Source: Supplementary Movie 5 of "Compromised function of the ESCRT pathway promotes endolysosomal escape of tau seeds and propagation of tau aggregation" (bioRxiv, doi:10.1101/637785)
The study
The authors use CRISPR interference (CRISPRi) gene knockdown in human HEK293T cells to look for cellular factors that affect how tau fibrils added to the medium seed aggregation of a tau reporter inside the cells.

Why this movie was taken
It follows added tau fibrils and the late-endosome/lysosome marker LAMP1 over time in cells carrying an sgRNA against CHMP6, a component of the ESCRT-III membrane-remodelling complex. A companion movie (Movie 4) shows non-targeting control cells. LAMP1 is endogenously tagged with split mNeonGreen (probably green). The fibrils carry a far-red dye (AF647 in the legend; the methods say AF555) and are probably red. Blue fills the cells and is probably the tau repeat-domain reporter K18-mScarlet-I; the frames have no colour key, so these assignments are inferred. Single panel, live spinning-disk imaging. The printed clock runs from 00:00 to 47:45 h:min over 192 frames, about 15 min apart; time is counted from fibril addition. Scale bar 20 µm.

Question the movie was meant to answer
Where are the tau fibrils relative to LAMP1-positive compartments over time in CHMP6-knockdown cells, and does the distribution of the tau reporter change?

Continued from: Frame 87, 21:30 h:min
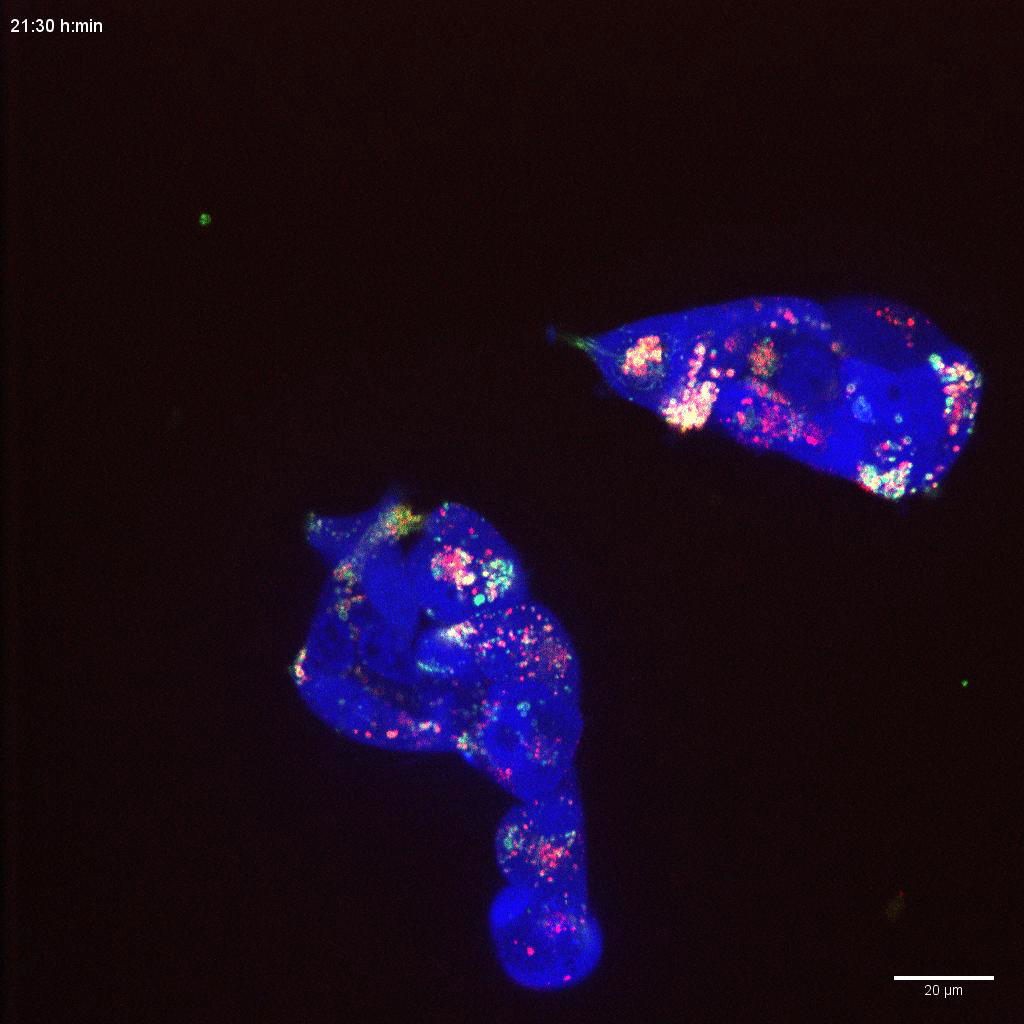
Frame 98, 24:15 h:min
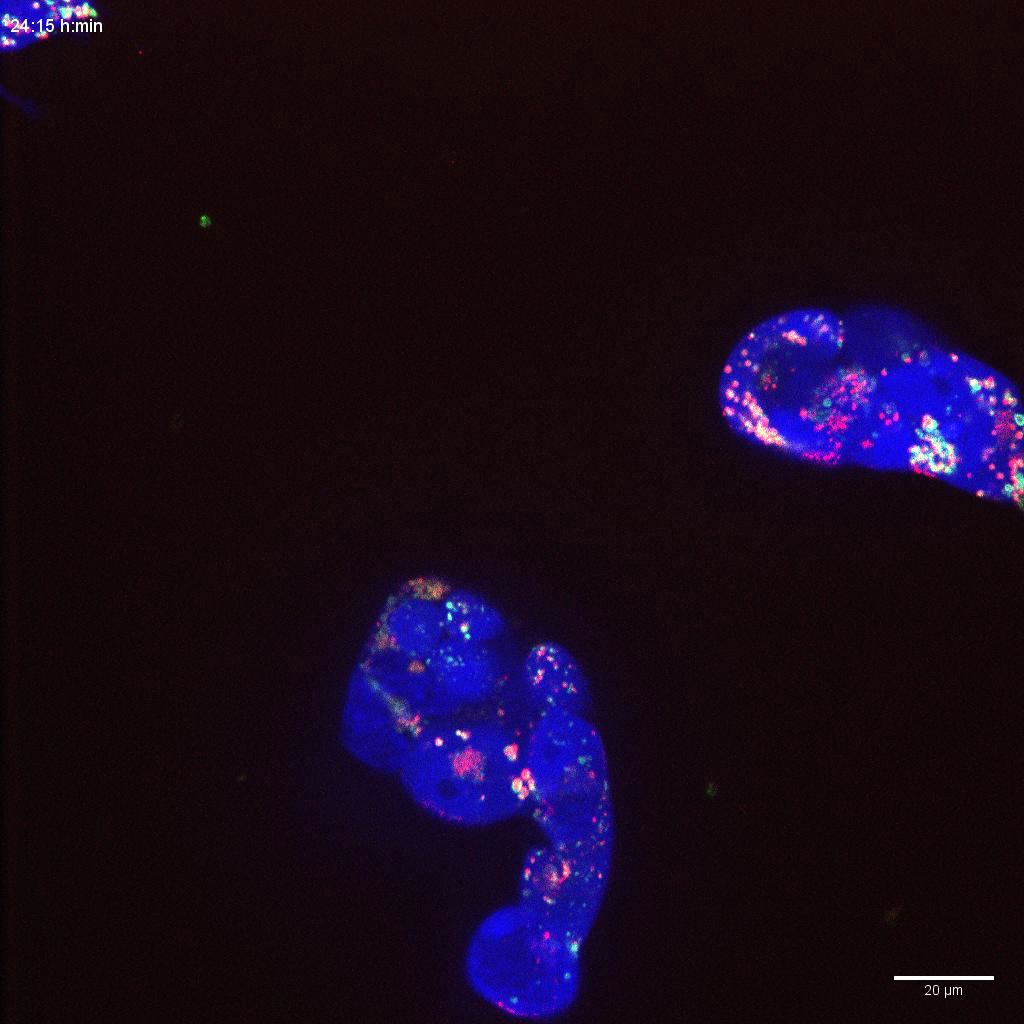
The cells keep remodelling their endolysosomal hubs as they change shape, and one neighbour now wraps around another. At the upper cluster's tapered end, the process withdraws by 23:00, and the fibril-rich cytoplasm there bends around a reporter-dim cell, forming a crescent by 24:15. This spreads its LAMP1-overlapping fibril vesicles into an arc, probably still membrane-bound. The cupped dim cell keeps its own small, fine-grained fibril–LAMP1 group, now fading from the optical section. Such wrapping could be early cell engulfment or simple crowding. Large LAMP1 rings elsewhere in this cluster mostly carry fibril signal too.

In the lower cluster, the apex cell's fibril group breaks up by about 22:30, leaving LAMP1-bright, fibril-poor puncta, though loss from focus may contribute. Another cell assembles a compact, LAMP1-poor fibril group from about 23:15, next to larger LAMP1-overlapping vesicles. Some mixed vesicles along the left edge may belong to a thin, reporter-poor cell stretching over the apex.

K18 stays diffuse apart from the upper cluster's 4 µm reporter-rich body. It remains beside the LAMP1 rings through 24:15 without clear growth or loss of soluble reporter around it, which supports a stable body but not an expanding seeded inclusion.

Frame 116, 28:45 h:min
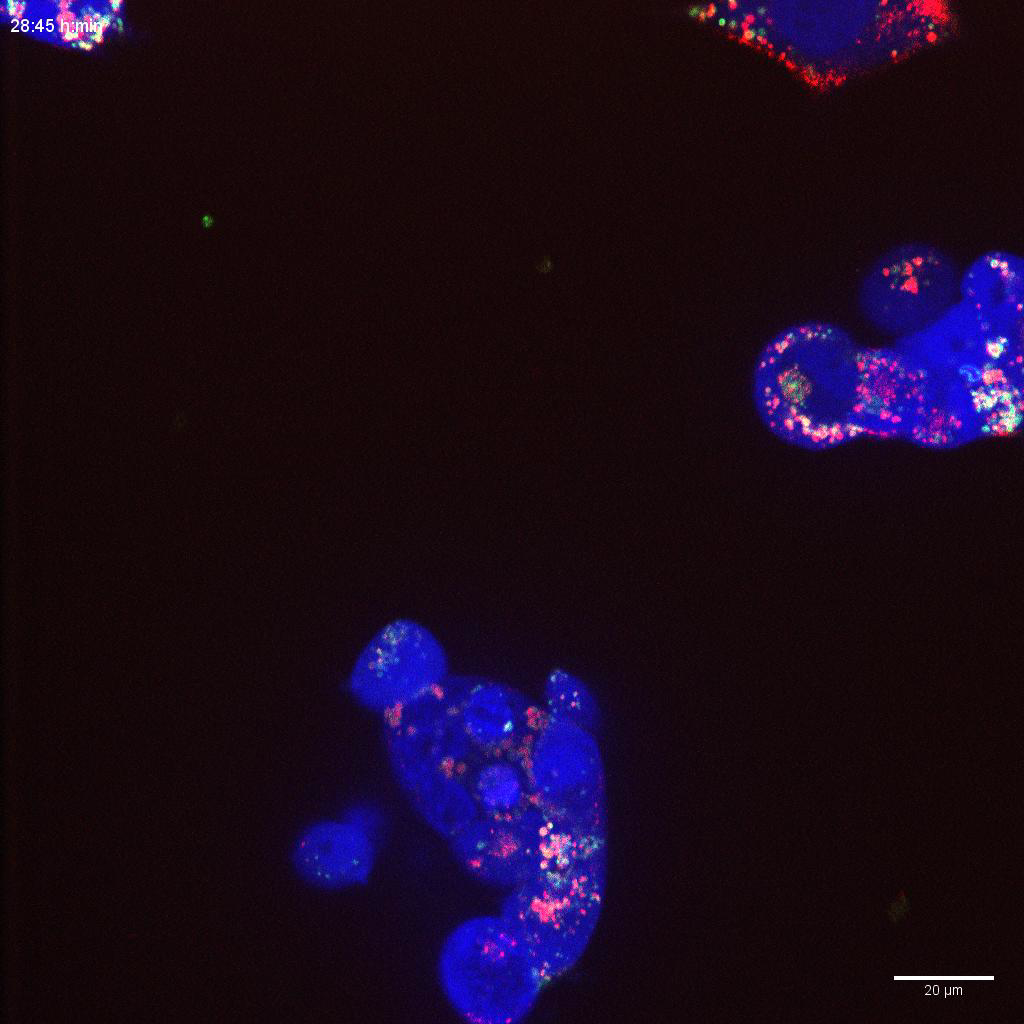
The cells keep most fibrils in packed vesicle groups while neighbours round up, wrap one another and shift apart. In the upper cluster, one reporter-dim cell comes into view at the outer side by 25:00 and rounds away; its scattered fibrils gather into a compact, LAMP1-poor mass by 28:45. The rounded end cell keeps its LAMP1-overlapping arc because it still cups a second reporter-dim cell. The fine-grained fibril–LAMP1 group that returns to view from 26:30 lies in that cupped cell, so it is the neighbour's endolysosomal hub and not tau leaked into the end cell.

In the lower cluster, fibril vesicles mass where the elongated cells join the cluster, some overlapping LAMP1 and others not. A reporter-poor cell arriving at the upper border carries dense fibrils along its medium-facing edge, so surface binding probably still persists there.

K18 remains largely diffuse. The upper cluster's 4 µm reporter-rich body persists, with LAMP1 along its margin and little fibril inside, which favours a lysosomal body but leaves an inclusion possible. Within the reporter-poor part of the lower cluster, two round bodies develop mottled or condensed reporter by 28:45; they resemble dying or engulfed cells more than seeded aggregates.

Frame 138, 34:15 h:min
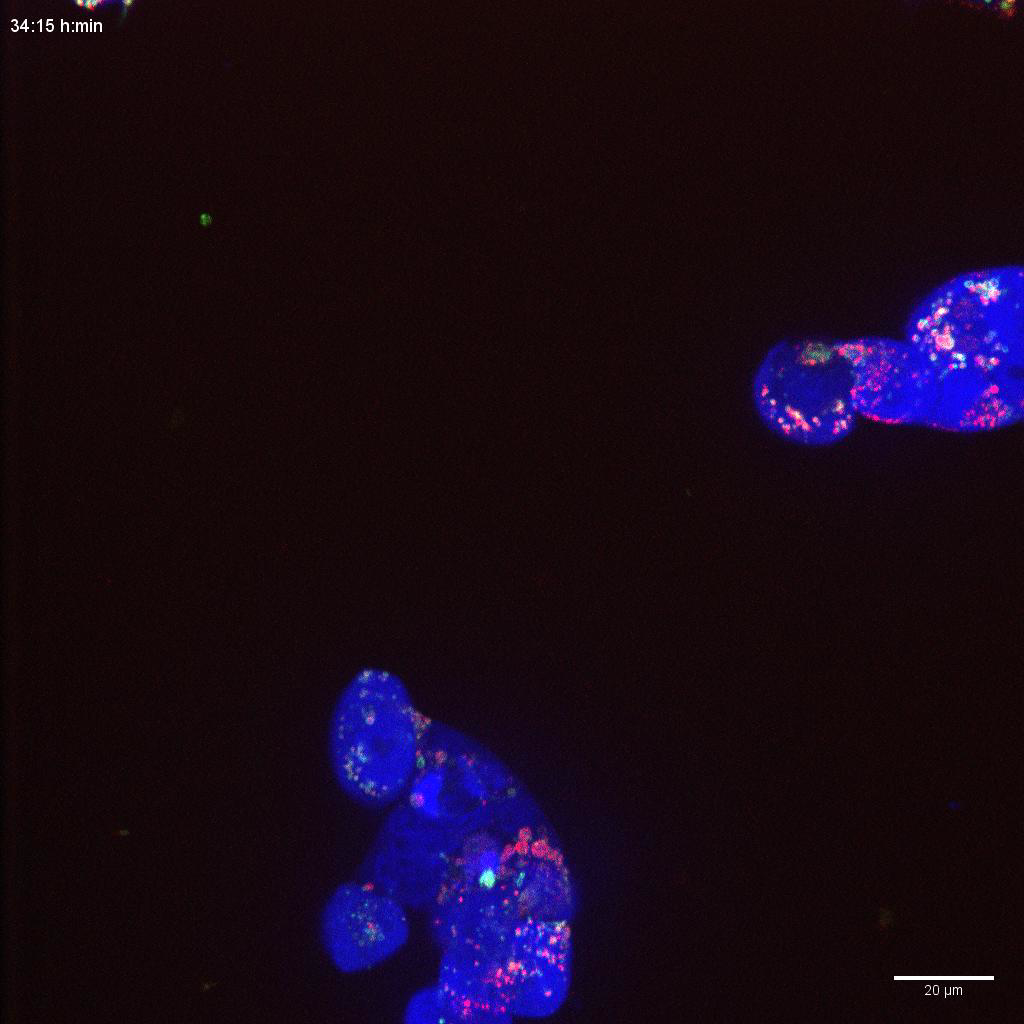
The cells still hold fibrils in vesicles, but neighbours now keep them in strikingly different compartments. Along one boundary in the lower cluster, loose fibril vesicles gather from about 31:30 and by 33:15 form an arc of large, round, LAMP1-poor bodies that persists at 34:15. This fits endosome clustering and perhaps fusion without full lysosomal maturation. The adjoining elongated cells' mixed mass instead breaks into finer puncta by 29:45, while another cell keeps a hollow, fibril-poor LAMP1 ring for several hours.

In the upper cluster, the reporter-dim cell cupped by the end cell carries its fine-grained fibril–LAMP1 group from one side to the other as a unit, supporting a mobile endolysosomal hub. The end cell's own LAMP1-overlapping vesicles stay in the crescent around it. The other reporter-dim cell, on the outer side, leaves focus by 31:30, so its fibril mass cannot be followed.

K18 remains mostly diffuse. The upper cluster's 4 µm reporter body can be followed to about 31:45, roughly 12 hours after it appeared, then is lost near the field edge. A reporter-bright body in the lower cluster becomes irregular, and another LAMP1- and reporter-bright spot is prominent at 34:15. Neither is clearly fibril-rich; engulfed cell remnants are plausible, but inclusions are not excluded.

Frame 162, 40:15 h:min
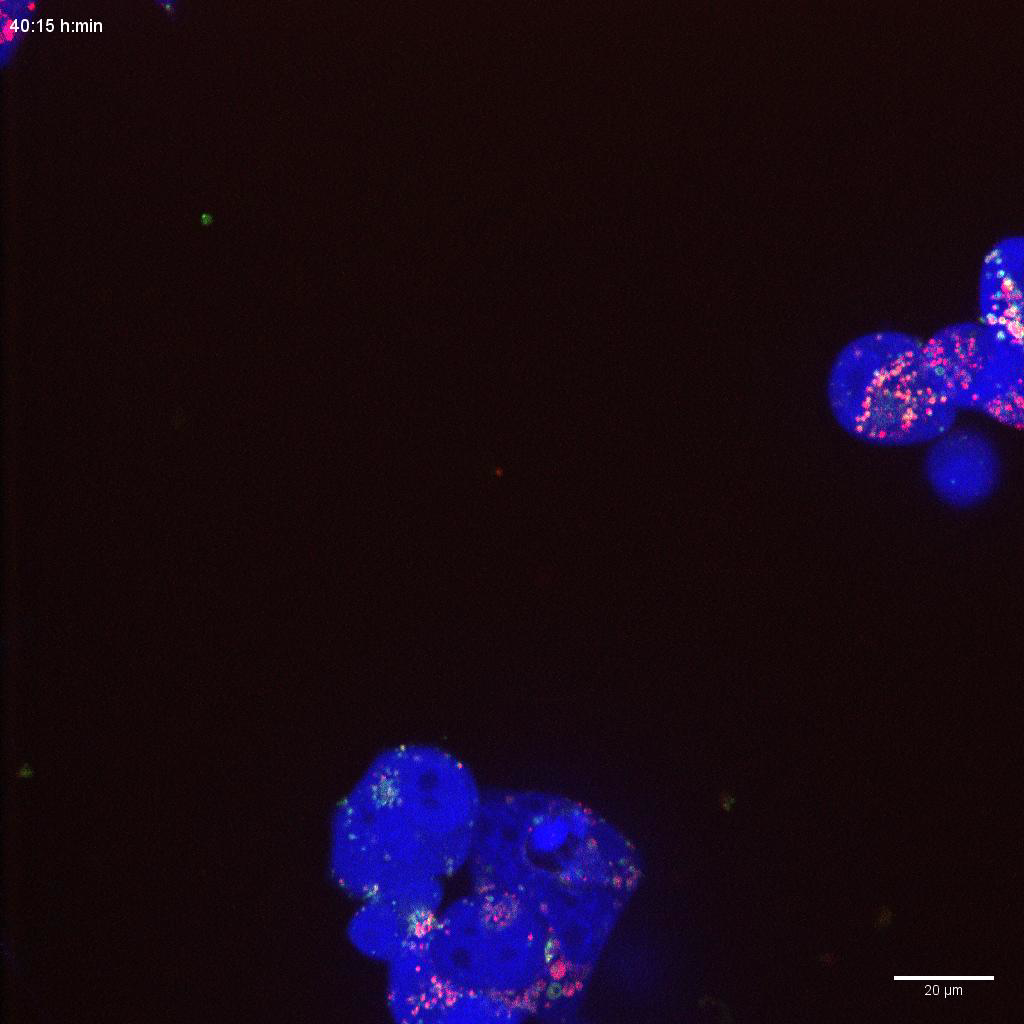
The cells keep fibrils in mobile vesicles, and the large LAMP1-poor bodies prove no more permanent than earlier hubs. In the lower cluster, their arc loosens by 35:15 and stretches along the cell edge by 37:15. At 40:15 several large fibril bodies lie beside a hollow, fibril-poor LAMP1 ring, so contact between compartments still does not guarantee fusion. The neighbouring bright expresser instead gathers LAMP1 vesicles into a compact, fibril-poor group from 37:15, probably around its centrosome, while rejoining the cluster.

In the upper cluster, the cupped reporter-dim cell slides to one side and leaves the optical section by about 37:15. The end cell's body then fills the section, with many discrete, partly LAMP1-overlapping fibril vesicles gathered beside its nucleus by 40:15. Its former arc therefore reflected wrapping around a neighbour more than a lasting arrangement beneath its own membrane.

K18 remains diffuse in most cytoplasm and nuclei. A dark, reporter-excluding space is clear at 35:15 and holds a bright reporter body from about 36:00, favouring an engulfed remnant in a vacuole over a cytosolic inclusion. A second bright-cored body, with weak fibril signal through its rounded surround, persists to at least 38:45 and is less certain. The LAMP1-bright spot fades by 35:15, so it gives little support for seeding.

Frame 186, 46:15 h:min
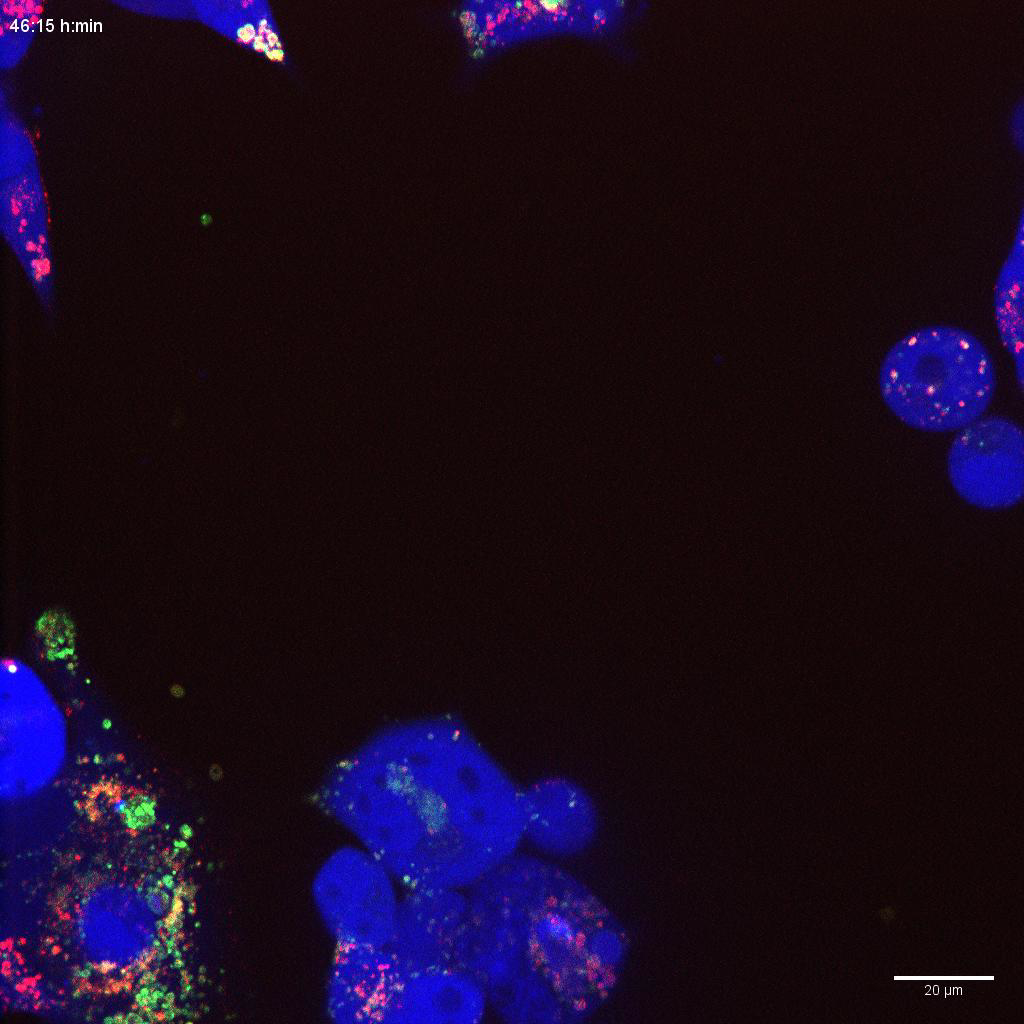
The newly arriving cells widen the range of outcomes. A very large, spread cell enters from about 41:15 beside the lower cluster, carrying many hollow, fibril-poor LAMP1 rings. Near its nucleus, a fine-grained fibril patch stays next to a packed LAMP1 cluster from 43:15 onward, although the two signals mix elsewhere. This again suggests incomplete fusion or maturation, perhaps with lysosome expansion under stress; its thinness may also make the vesicles clearer.

At that interface, a small reporter-bright spot persists for at least three hours while the cytoplasm is dim. It joins the upper cluster's earlier 4 µm body as a candidate inclusion, and unlike that body it touches a fibril patch, but lysosomal reporter or low expression could explain it.

Other arrivals pack fibrils into strongly LAMP1-overlapping vesicles at a tapered tip, or retain fibrils along a medium-facing edge. The upper cluster's end cell separates, showing only scattered vesicles. In the lower cluster, the engulfed body has given way to smaller reporter patches among fibril vesicles; breakdown is plausible, but seeding cannot be excluded. Most cells' K18 remains diffuse.

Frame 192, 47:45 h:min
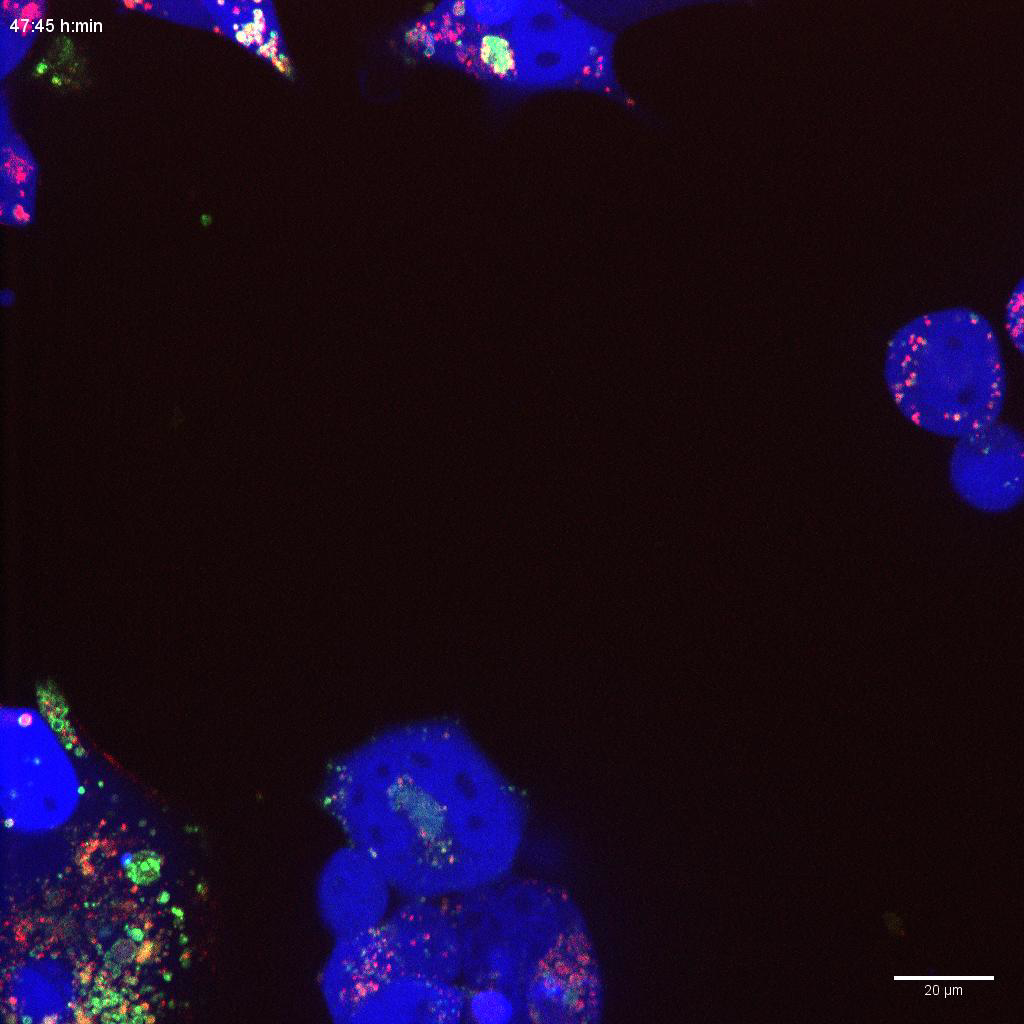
By the end of the movie, the cells still hold most fibrils in vesicle-like compartments, and fibril delivery and LAMP1 acquisition remain unequal between neighbours. In the large spread cell, the fine-grained fibril patch and packed LAMP1 cluster shift together but stay separate, so lasting proximity still does not mean fusion. A thin fibril line along its medium-facing edge by 47:45 suggests some surface binding continues. A cell moving into view at the top instead carries a compact LAMP1-rich body with some fibril signal, surrounded by many fibril vesicles with little LAMP1.

The candidate reporter inclusion persists beside the LAMP1 cluster and travels with it without obvious growth. That makes an attached or lysosomal body at least as plausible as a growing cytosolic aggregate. K18 elsewhere stays mostly diffuse, including in fibril-rich cells, so nearly 48 hours of exposure yields no clear widespread seeding here.

Only about 40% of internal fibril signal overlaps LAMP1 at this point, against about 70% in the control cells of Movie 4. That fits CHMP6 loss keeping fibrils out of LAMP1 compartments or letting them leave, but one field per condition and no membrane-damage marker cannot tell these apart.

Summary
HEK293T cells bind tau fibrils at their surface, endocytose them and sort them toward LAMP1-bearing late endosomes and lysosomes; the K18 reporter should condense if fibrils reach and template cytosolic tau. At 00:00, fibrils only dot medium-facing edges and K18 is diffuse. By 02:00, rims are nearly continuous and the first internal puncta appear. From about 03:00 to 08:00, fibrils gather beside nuclei, and by 13:15 most surface rims on the upper cluster are gone.

Afterwards, cells mainly rearrange internal cargo. Some pack fibrils into large LAMP1-overlapping vesicles (21:30), whereas others hold LAMP1-poor groups, including large round bodies at 34:15. These groups form, loosen and reform, which favours mobile endosomes over solid cytosolic deposits. Cells also wrap one another: from 24:15 to about 36:00 fibril-rich cytoplasm at the upper cluster's end cups a reporter-dim neighbour with its own fibril hub. At 47:45, fibrils remain abundant, probably because the amyloid core resists digestion or uptake continues. K18 stays mostly diffuse. Cells enter and leave the field, so late frames partly sample different cells.

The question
The movie answers it partly. Fibrils move from the surface (00:00, 02:00) into vesicle-like structures that overlap LAMP1, lie beside it or lack it (08:00, 13:15, 21:30, 34:15, 47:45). About half of the internal fibril signal overlaps LAMP1 from 08:00 to 24:15, and roughly 30–40% from 27:15 on. In the non-targeting control, Movie 4, overlap is about 80% at 08:00 and about 70% at 24:15 and 40:15. So fibrils sit outside LAMP1 compartments more often in the knockdown field, although there is one field per condition, display scaling differs and some LAMP1 signal bleeds into the fibril channel.

The reporter shows no clear widespread redistribution, unlike the many bright reporter bodies that develop by 22:20 in Movie 2 of the same study. Two local reporter bodies are unproven candidates: one of 4 µm in the upper cluster (19:45–31:45) and a small spot in the spread cell (through 47:45). Bodies inside the lower cluster fit engulfed remnants better. A single optical section cannot show whether LAMP1-poor fibrils are endosomal or cytosolic, and small aggregates may be missed.

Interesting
First, the upper cluster's reporter body reaches 4 µm within half an hour of first being absent, is faintly outlined by LAMP1, holds little fibril and barely changes for about 12 hours. It may be reporter aggregate cleared into a lysosome, or a fragment of a neighbour. Its persistence is clear, its nature uncertain; an amyloid dye, LC3 and a z-stack would test it. Swollen LAMP1 rings (00:00) are less telling, because control cells have them too.

Second, neighbours with similar exposure keep fibrils in LAMP1-rich or LAMP1-poor vesicles for hours (13:15, 21:30). Unequal knockdown or endosome maturation could explain this. I am fairly confident of the difference; test it with Rab5/Rab7 markers, galectin-3 for damage and per-cell CHMP6 measurements.

Third, at 47:45 a large cell in the lower cluster has many dark, nucleolus-like spots around a central LAMP1 hub. It may be multinucleate, perhaps through failed ESCRT-III-dependent abscission. My confidence is low, because one lobed nucleus, vacuoles or overlapping cells could look similar and no division was seen. Nuclear and membrane stains, z-stacks and lineage tracking against controls would test it.

